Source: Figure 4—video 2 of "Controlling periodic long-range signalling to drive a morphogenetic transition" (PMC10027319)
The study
The authors image starved Dictyostelium AX3 cells, which relay cAMP to one another in waves, and combine cell tracking, optogenetics, physical blocks and modelling to ask how the signalling centre controls the waves.

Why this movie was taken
It is a repeat experiment following one spiral wave centre, unperturbed, from about 5-6 h after starvation. Cells express Flamindo2 (cAMP reporter, dimmer when internal cAMP is high) and H2B-mCherry (nuclei, for tracking). Left: raw images (apparently the Flamindo2 channel). Middle: signalling state of each cell (red high cAMP, blue low). Right: signalling phase (white inactive, red activating, black maximally activated, blue deactivating). White line: spiral curve fitted to maximally activated cells; crosses: axis of rotation and spiral tip. Bottom row: zoom of the top row, with the track of the tip. Widefield, 10x. The printed clock, read as h:min:s, runs from 00:03:10 to 01:59:55; its zero point is not stated. Scale bars 100 µm.

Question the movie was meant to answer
How do the spiral tip's motion, the shape of the spiral wave and the surrounding cells behave over time?

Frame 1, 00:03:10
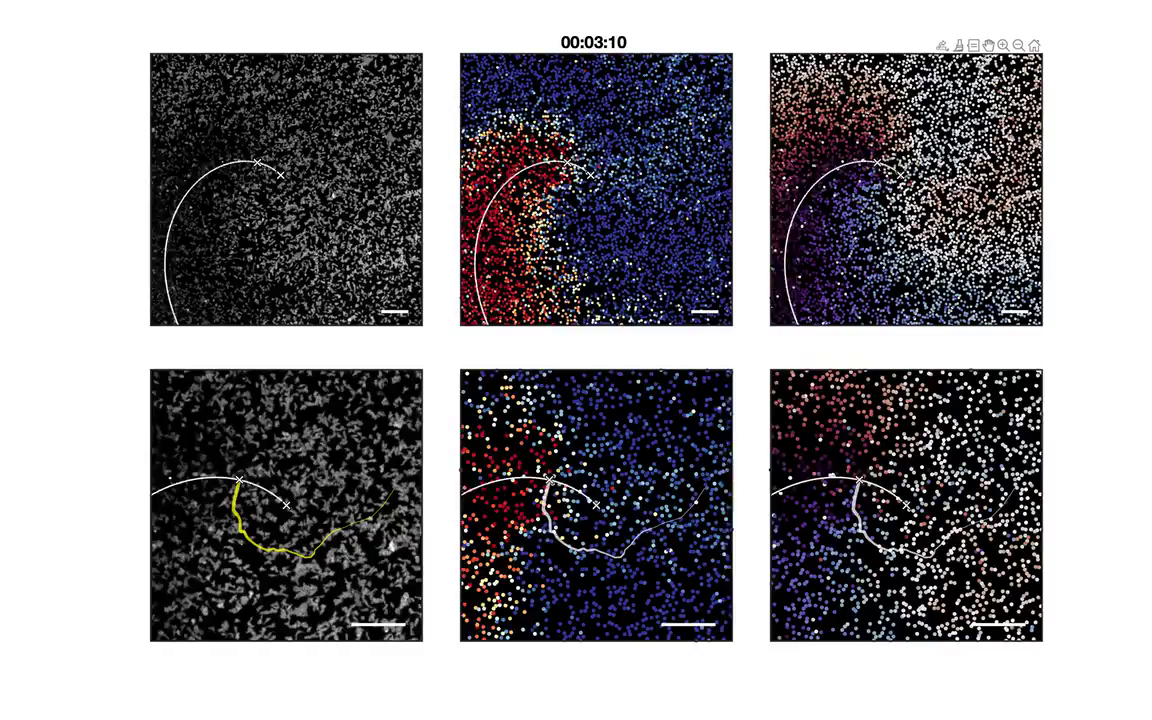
Starved Dictyostelium cells form an excitable sheet that gathers itself by relaying cAMP. From other work, extracellular cAMP binds the receptor cAR1 and drives adenylyl cyclase A. The cell makes and secretes more cAMP, then adapts and stays refractory while phosphodiesterase clears the signal. Neighbours therefore fire in sequence, and cells crawl toward the oncoming wave. A broken wave can curl into a spiral whose tip re-excites recovering cells, so the centre needs no dedicated pacemaker cells. The experiment asks how that tip, the wave's shape and the cells' positions influence one another as aggregation proceeds.

At present one broad spiral arm is passing through a still dispersed population, with no streams or mound. Flamindo2 is dim in the cells along the arm, and the state map scores them as high in cAMP. Activating cells lie ahead of the arm, deactivating cells lie behind it, and most of the remaining field is inactive. This order implies clockwise rotation, which fits the tip's track. The tip sits about 100 µm from the rotation axis and has just swept a wide, open arc, so it is circulating around a large core, probably of cells that are excitable but not being fully activated.

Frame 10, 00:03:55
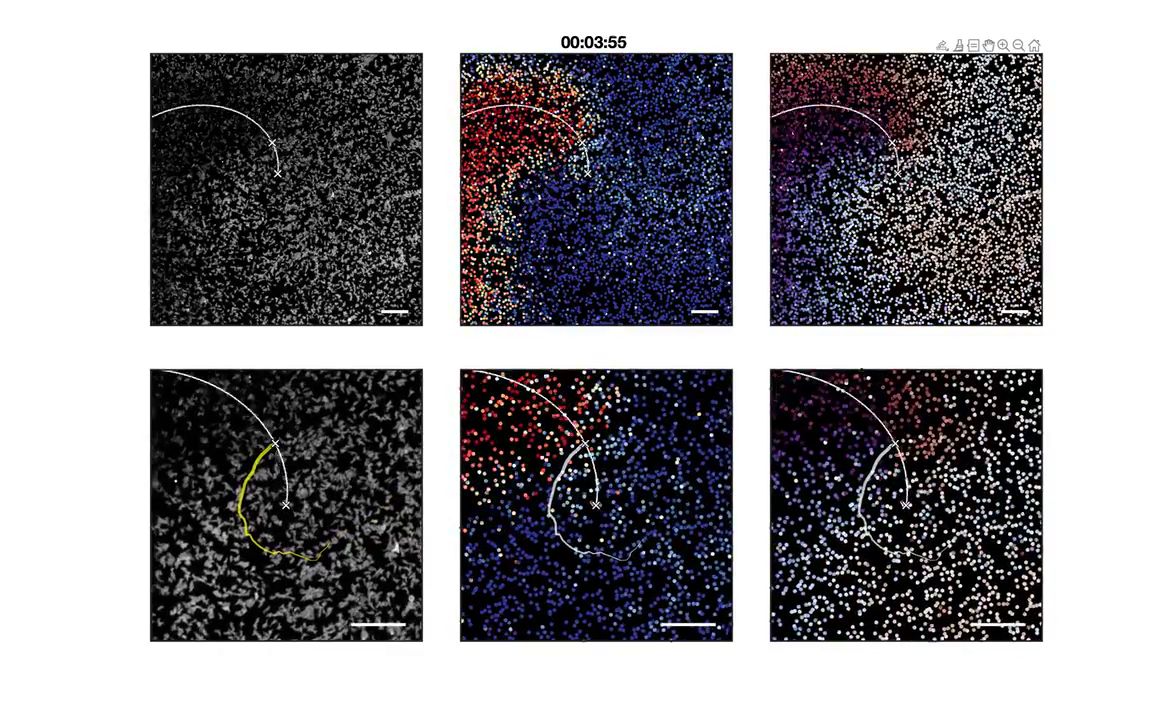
The cAMP wave has rotated clockwise as cells along its leading edge fire and those behind switch off. Over 45 s, cells above the earlier arm and beside the tip rose to high cAMP, and those on the trailing side, toward the lower left, fell back through the deactivating phase. The individual cells shift far less than the wave, so the signal is being handed from cell to cell. The front advanced roughly 150 µm, whereas Dictyostelium in other work crawls only about 10 µm per minute.

The tip turned about 50° around the axis, which would give a full turn in roughly 5 min if that rate holds. It also swung outward, from about 100 to nearly 120 µm from the axis, so the core is broad and probably not a fixed circle. Cells near the axis show only low to intermediate cAMP, consistent with my guess that they are not fully activated. Behind the arm, adenylyl cyclase is probably adapting while phosphodiesterase clears cAMP, which would let cells recover for the next pass. Cells remain dispersed.

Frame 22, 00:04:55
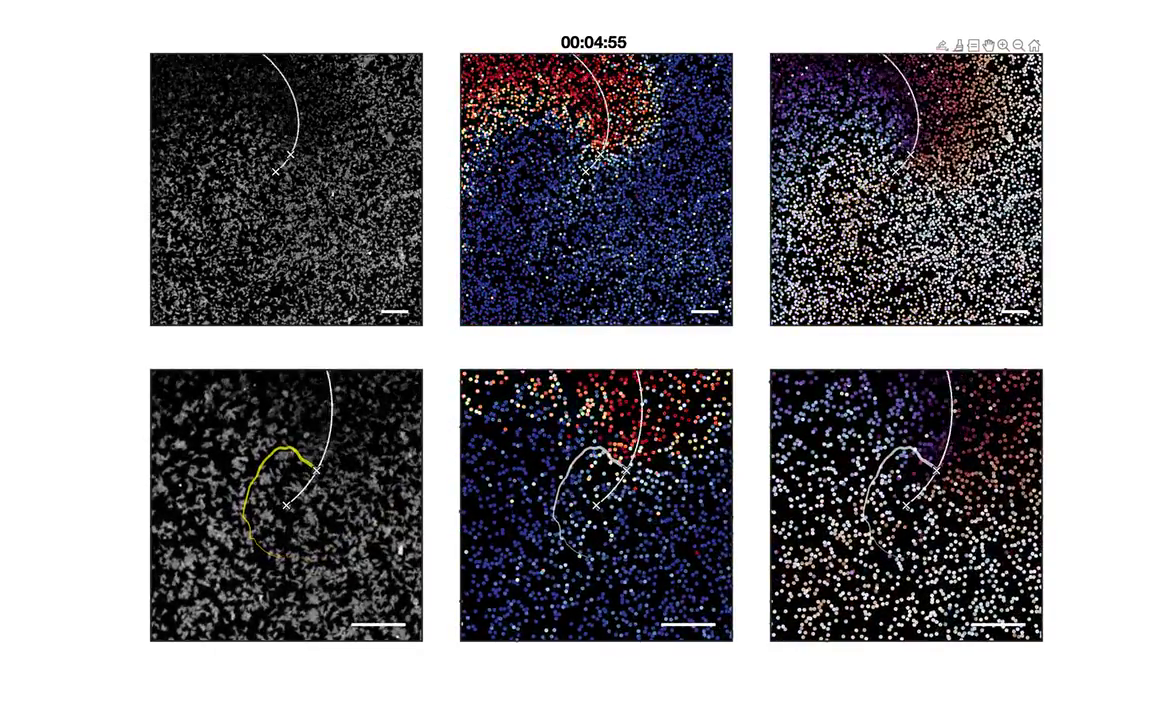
The wave keeps circulating because the cells that fired first are switching off while rested cells ahead are switched on. Over this minute, cells down the left flank fell from high to low cAMP, probably as their cyclase adapted and phosphodiesterase degraded the signal. Cells beyond the tip on the right entered the activating phase and then rose to high cAMP. This front advanced about 250 µm, still far faster than cells can crawl, and the population remains dispersed.

The tip turned roughly 50° in 60 s, implying nearer 7 min per turn than the 5 min estimated earlier, although both extrapolate from a short arc. Its distance from the axis fell from about 115 to 85 µm, so the core is not a fixed circle. Fully activated cells now reach close to the tip, while those at the axis show only low to intermediate cAMP. One partial turn cannot distinguish lasting contraction from tip wobble. The low-cAMP cells behind the arm are probably regaining excitability before its return.

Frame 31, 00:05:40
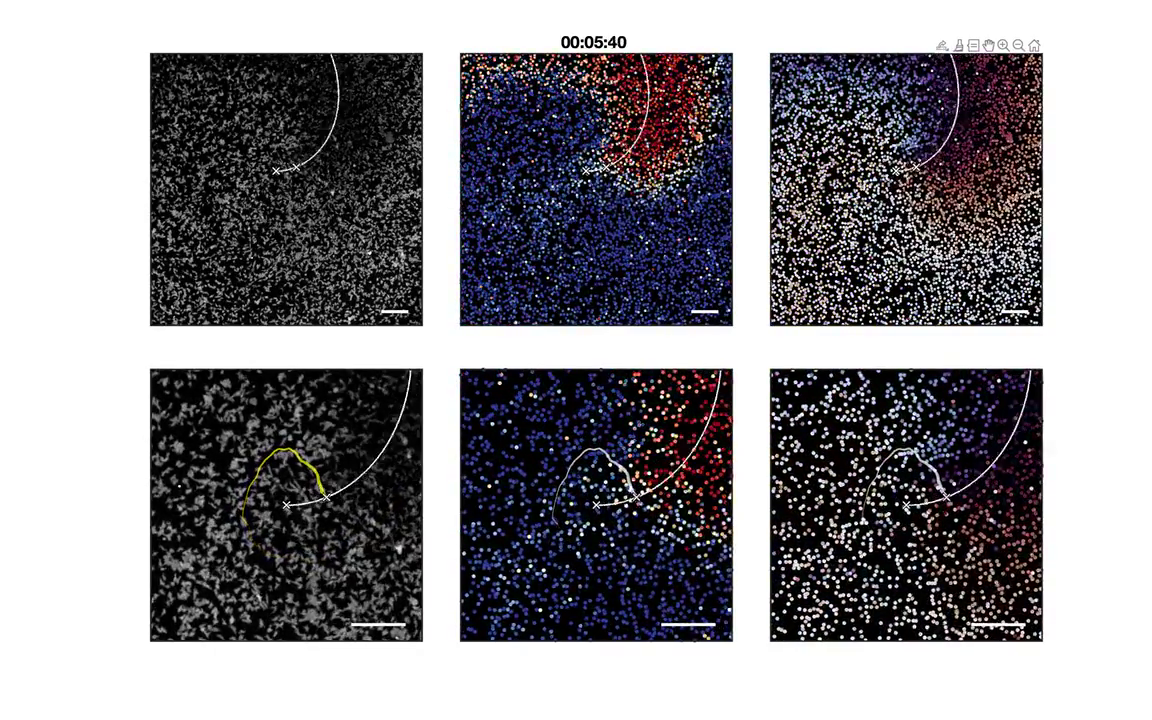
The spiral persists because its tip keeps finding recovered cells to excite. Over 45 s, cells to the right of and below the arm entered the activating phase and then rose to high cAMP, while cells at the upper left and just behind the tip fell to low cAMP. That sharp trailing edge probably reflects adaptation of adenylyl cyclase, with phosphodiesterase clearing the signal. The refractory cells left behind would stop the wave from running backward.

The outer front crossed roughly 200 µm, but the tip moved only about 55 µm. The tip turned nearly 40°, which alone would imply about 7 min per turn. Since 00:03:10, however, the arm farther out has swept about 150° in 2.5 min, so the wave itself turns in about 6 min and the tip's uneven pace misleads. Its slower travel is expected for a rotating wave; strong curvature there may also weaken relay, because few firing cells supply cAMP to many resting ones.

The tip's distance from the axis fell again, from about 85 to 75 µm. This could be contraction, but less than one turn cannot exclude meander. Cells remain dispersed, so no visible regrouping accompanies it.

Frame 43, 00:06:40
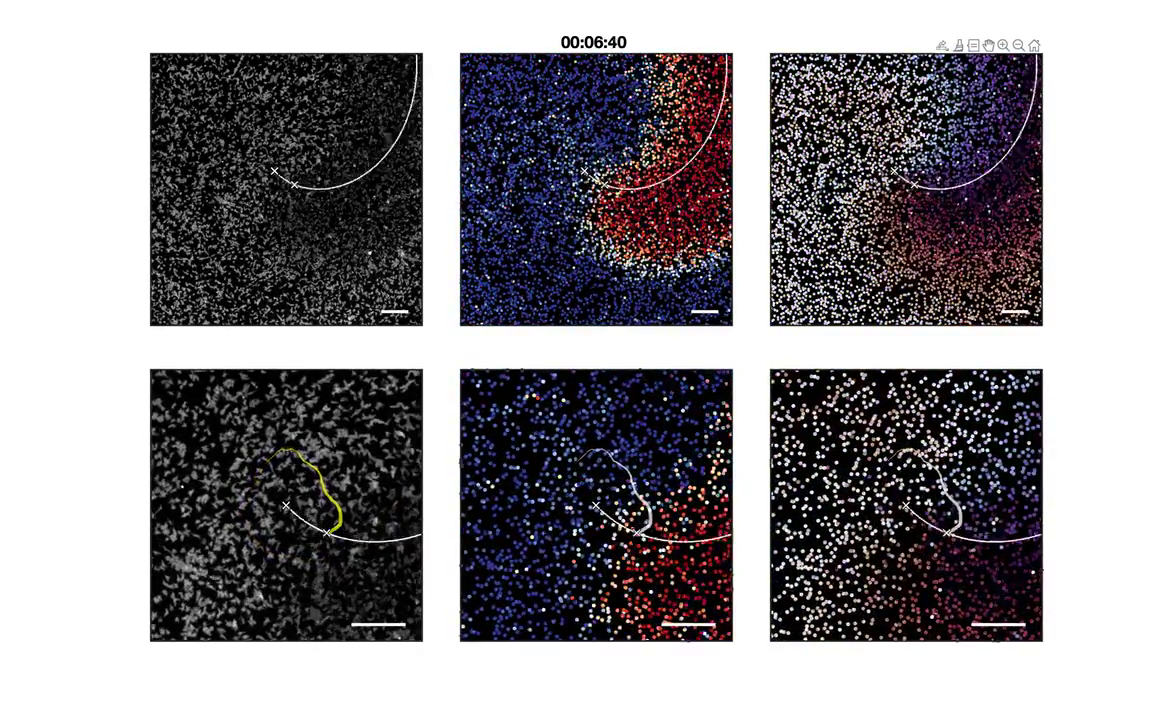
The tip is meandering around its core rather than steadily closing in on it. Its distance from the axis rose gradually from about 75 to just over 100 µm by 06:25, then fell to roughly 90 µm. This weakens the case for contraction. It turned about 45° clockwise, slowly while drifting outward and faster as it curved back, whereas the arm farther out swept about 65° in the same minute. The wave as a whole therefore keeps its turn of about 6 min while the tip lags and wobbles.

Meanwhile, the firing front advanced nearly 300 µm and hooked beneath the axis, where resting cells passed through the activating phase to high cAMP. Cells above the tip fell to low cAMP. The tip's detour may reflect incompletely recovered cells near the core, with the inward bend following once cells below it could fire. Local density or error in the spiral fit could also contribute. Cells remain dispersed, so gross regrouping is unlikely to explain this wobble.

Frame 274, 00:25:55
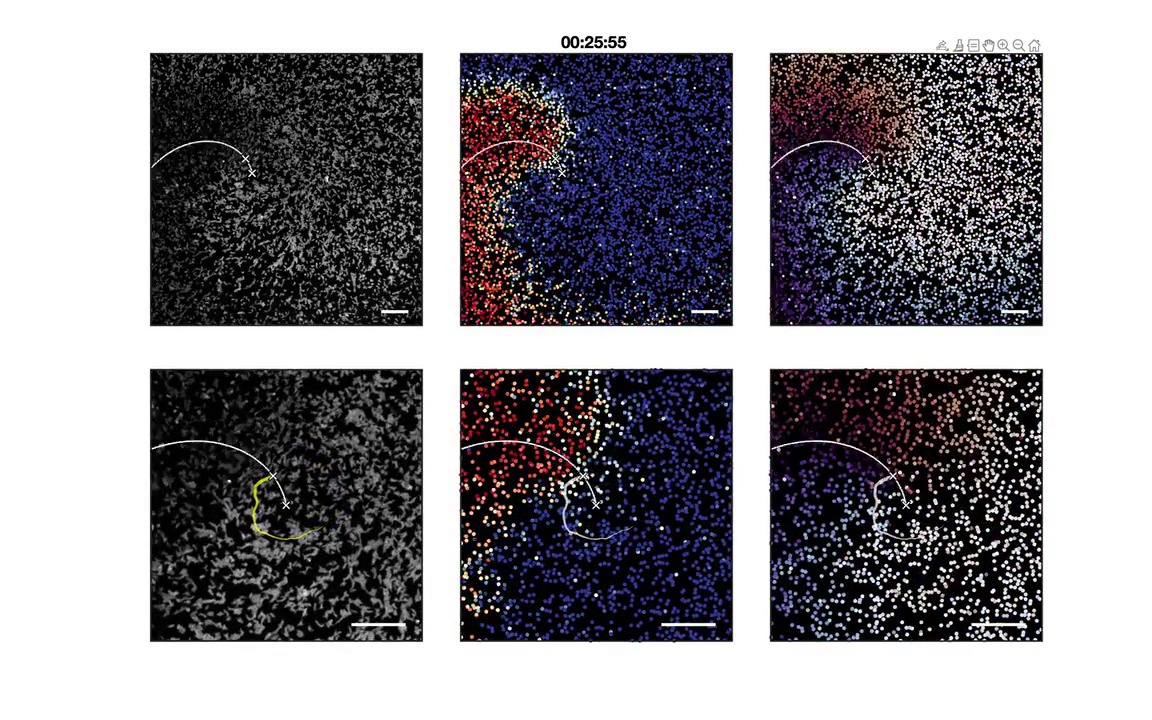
The spiral centre now circulates faster on a tighter core, and it has moved. Over about 20 min the fitted axis drifted roughly 110 µm through the cell sheet, although the sheet as a whole did not shift, so the wave centre was not tied to particular cells. The tip's path shrank only slowly until about 00:23, from near 90 to 80 µm. Between about 00:24 and 00:26 it dropped to roughly 65 µm and became much more even, so contraction and loss of meander came largely in one step. A turn now takes about 5.2 min, against 5.9 at first.

The arm is more tightly curved, but its high-cAMP band is not narrower, about 350 to 380 µm throughout. Away from the core, cells still spend about 2 min at high cAMP in each cycle, so the shorter cycle comes out of their rest, from about 4 to 3 min. Cells are therefore probably recovering excitability sooner, perhaps through developmental changes in receptors or phosphodiesterase, which would also let the tip turn more sharply.

Cells are at most slightly more aligned than before, and no streams or mound have formed. The tightening precedes overt aggregation, though modest central crowding could contribute.

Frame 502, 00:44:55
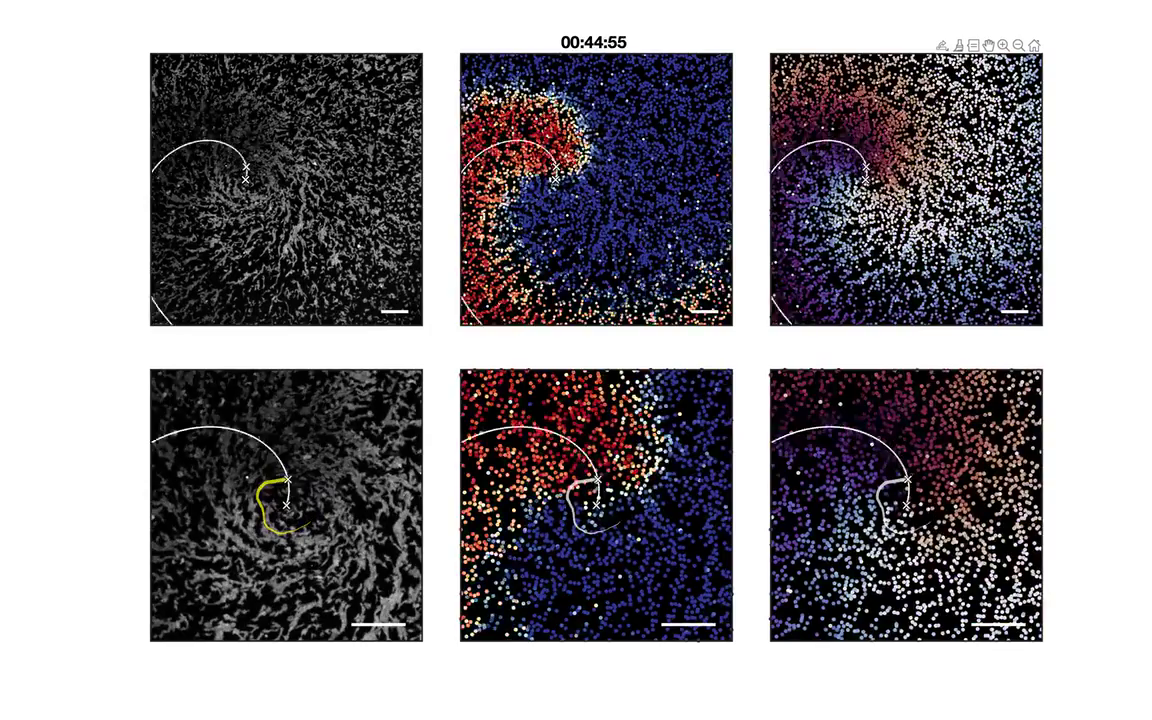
The spiral centre keeps tightening while the cells around it organise, so signalling and movement now appear coupled. The tip stays about 45 to 60 µm from the axis over the latest turn, and its path is rounder. The centre has nearly stopped wandering, moving only about 30 µm since 00:25:55. One turn takes about 4.4 min, against 5.2 then. The high-cAMP phase still lasts nearly 2 min, so the cells' rest keeps shortening. The arm is more tightly wound, and its outer turn of firing cells now lies in the same field as the inner one.

Cells are lining up head to tail in short files, with gaps opening between them. Farther out the files point toward the centre; within about 200 µm many run around it instead, where cells are already slightly denser than outside. Each wave probably re-orients cells inward, and secretion of cAMP from their rears recruits followers, as in other aggregates. The files look like early streams, but no mound has formed. Local crowding could strengthen relay and tighten the tip's path, and more frequent waves could guide cells better. This is plausible feedback, but the movie shows only that the two changes occur together.

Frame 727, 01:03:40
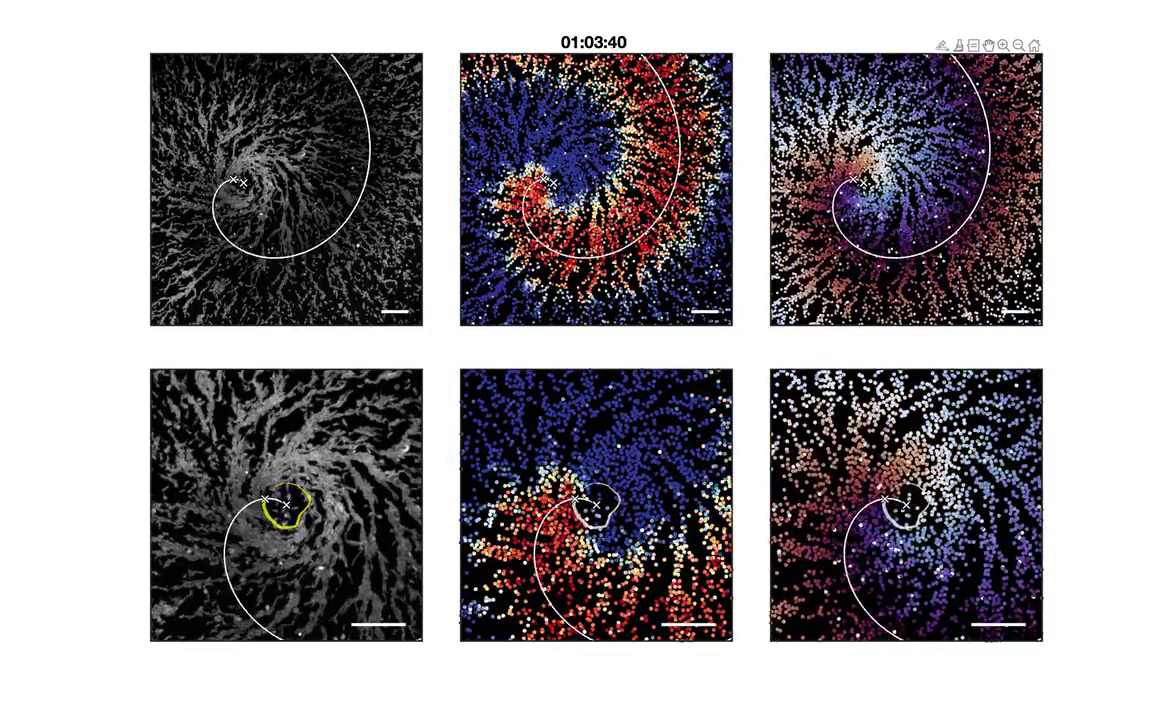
The spiral centre has become a ring of cells that carries the wave, and the population is now streaming into it. The short files have merged into longer, branching streams with wide gaps between them, and their inner ends bend around a core that holds only a few cells. So my earlier guess of an excitable but under-activated core no longer fits here: the tip now circles a gap with few cells to relay cAMP.

The tip stays only about 35 to 45 µm from the axis, on a nearly circular path that shows little meander. A turn takes about 3.7 min, against 4.4 before. The arm is more tightly wound than this faster rhythm alone explains: outward spacing fell from about 1,200 to 730 µm, so the wave slowed from roughly 270 to 200 µm/min. Cells still fall to low cAMP between passes, so they recover within this shorter period.

Crowding into the ring may shorten the relay circuit and quicken the waves that guide more cells in. However, in the study's companion movie, where an agarose block kept the centre open at a radius of about 55 to 70 µm, the turn still shortened from about 4.3 to 3.6 min. Faster recovery is therefore probably important as well. No mound has formed.

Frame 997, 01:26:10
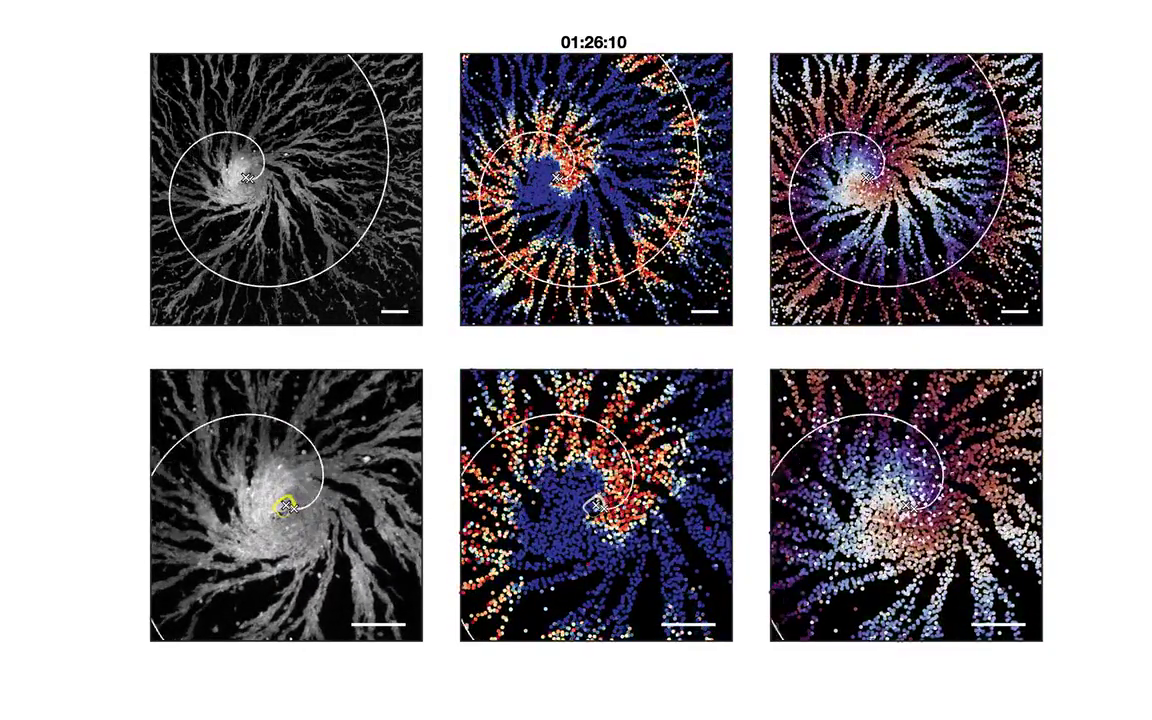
The ring has closed into a compact aggregate that looks like an early mound, and it still works as the signalling centre. Cells filled the central gap by about 01:21, and long, well separated streams feed the aggregate from all sides. The Flamindo2 brightness there probably reflects piled-up cells in widefield rather than low cAMP, because the clockwise wave still crosses the aggregate and cells fall to low cAMP between passes.

The tip circles only about 15 to 20 µm from the axis, against 35 to 45 µm before, yet a turn has shortened only from about 3.7 to 3.4 min. Path length therefore no longer seems to set the rhythm; the time cells need to recover probably does. The outer arm is also more tightly wound, with successive turns about 490 µm apart against 730 µm. At a nearly unchanged period, this means the wave has slowed from about 200 to 145 µm/min. Strong curvature, incomplete recovery or relay confined to streams could explain this.

Inflow and crowding probably closed the core, extending the contraction seen earlier, although the movie cannot establish which change came first.

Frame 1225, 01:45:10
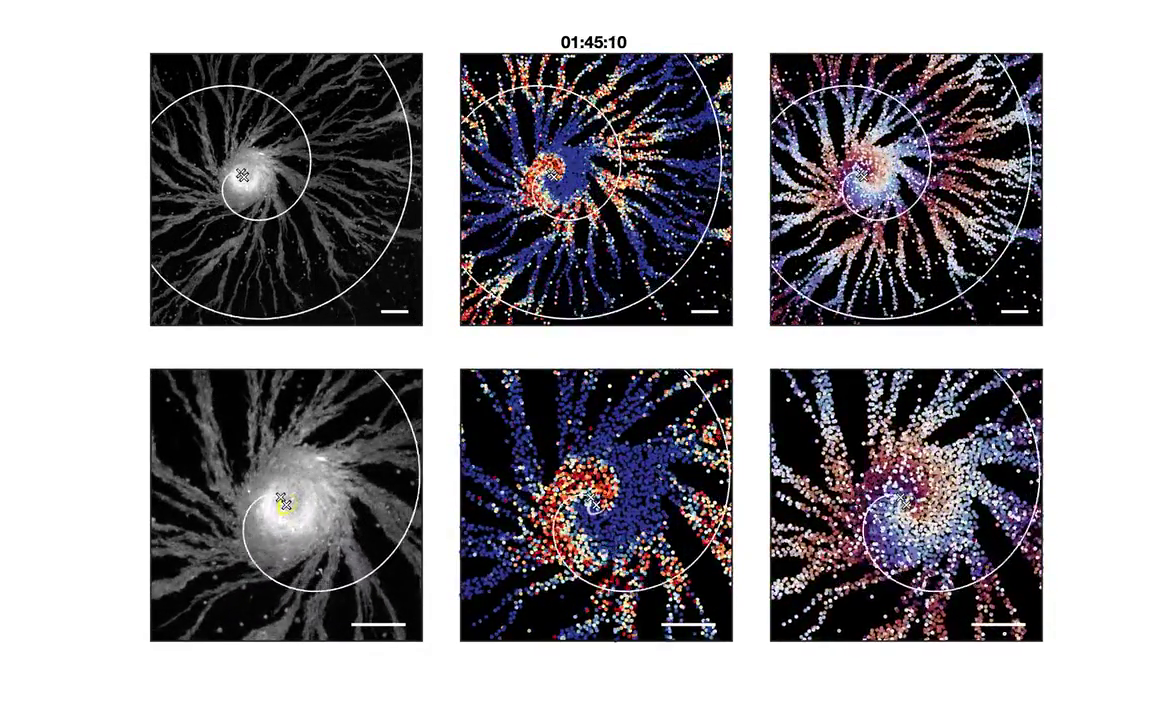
The centre has settled into a steady rhythm while cells keep packing into it. The aggregate is denser and more mound-like, and swirling streams feed it as the periphery empties. The clockwise wave still crosses it, with cells falling to low cAMP between passes. A turn takes about 3.5 min and the tip stays roughly 10 to 20 µm from the axis, so contraction has nearly levelled off. A period that does not shorten despite further crowding supports my idea that recovery time, rather than path length or density alone, now sets the rhythm.

The arm has nevertheless wound tighter: successive turns lie about 375 µm apart, against some 490 µm at 01:26:10, implying that the wave slowed from about 145 to 110 µm/min. Most of this change came between about 01:28 and 01:38. Because it holds well away from the tip, strong curvature is a weaker explanation than I suggested. Relay confined to separated streams, with cAMP lost into the gaps, or developmental change in excitability seems more likely, but the movie cannot separate them.

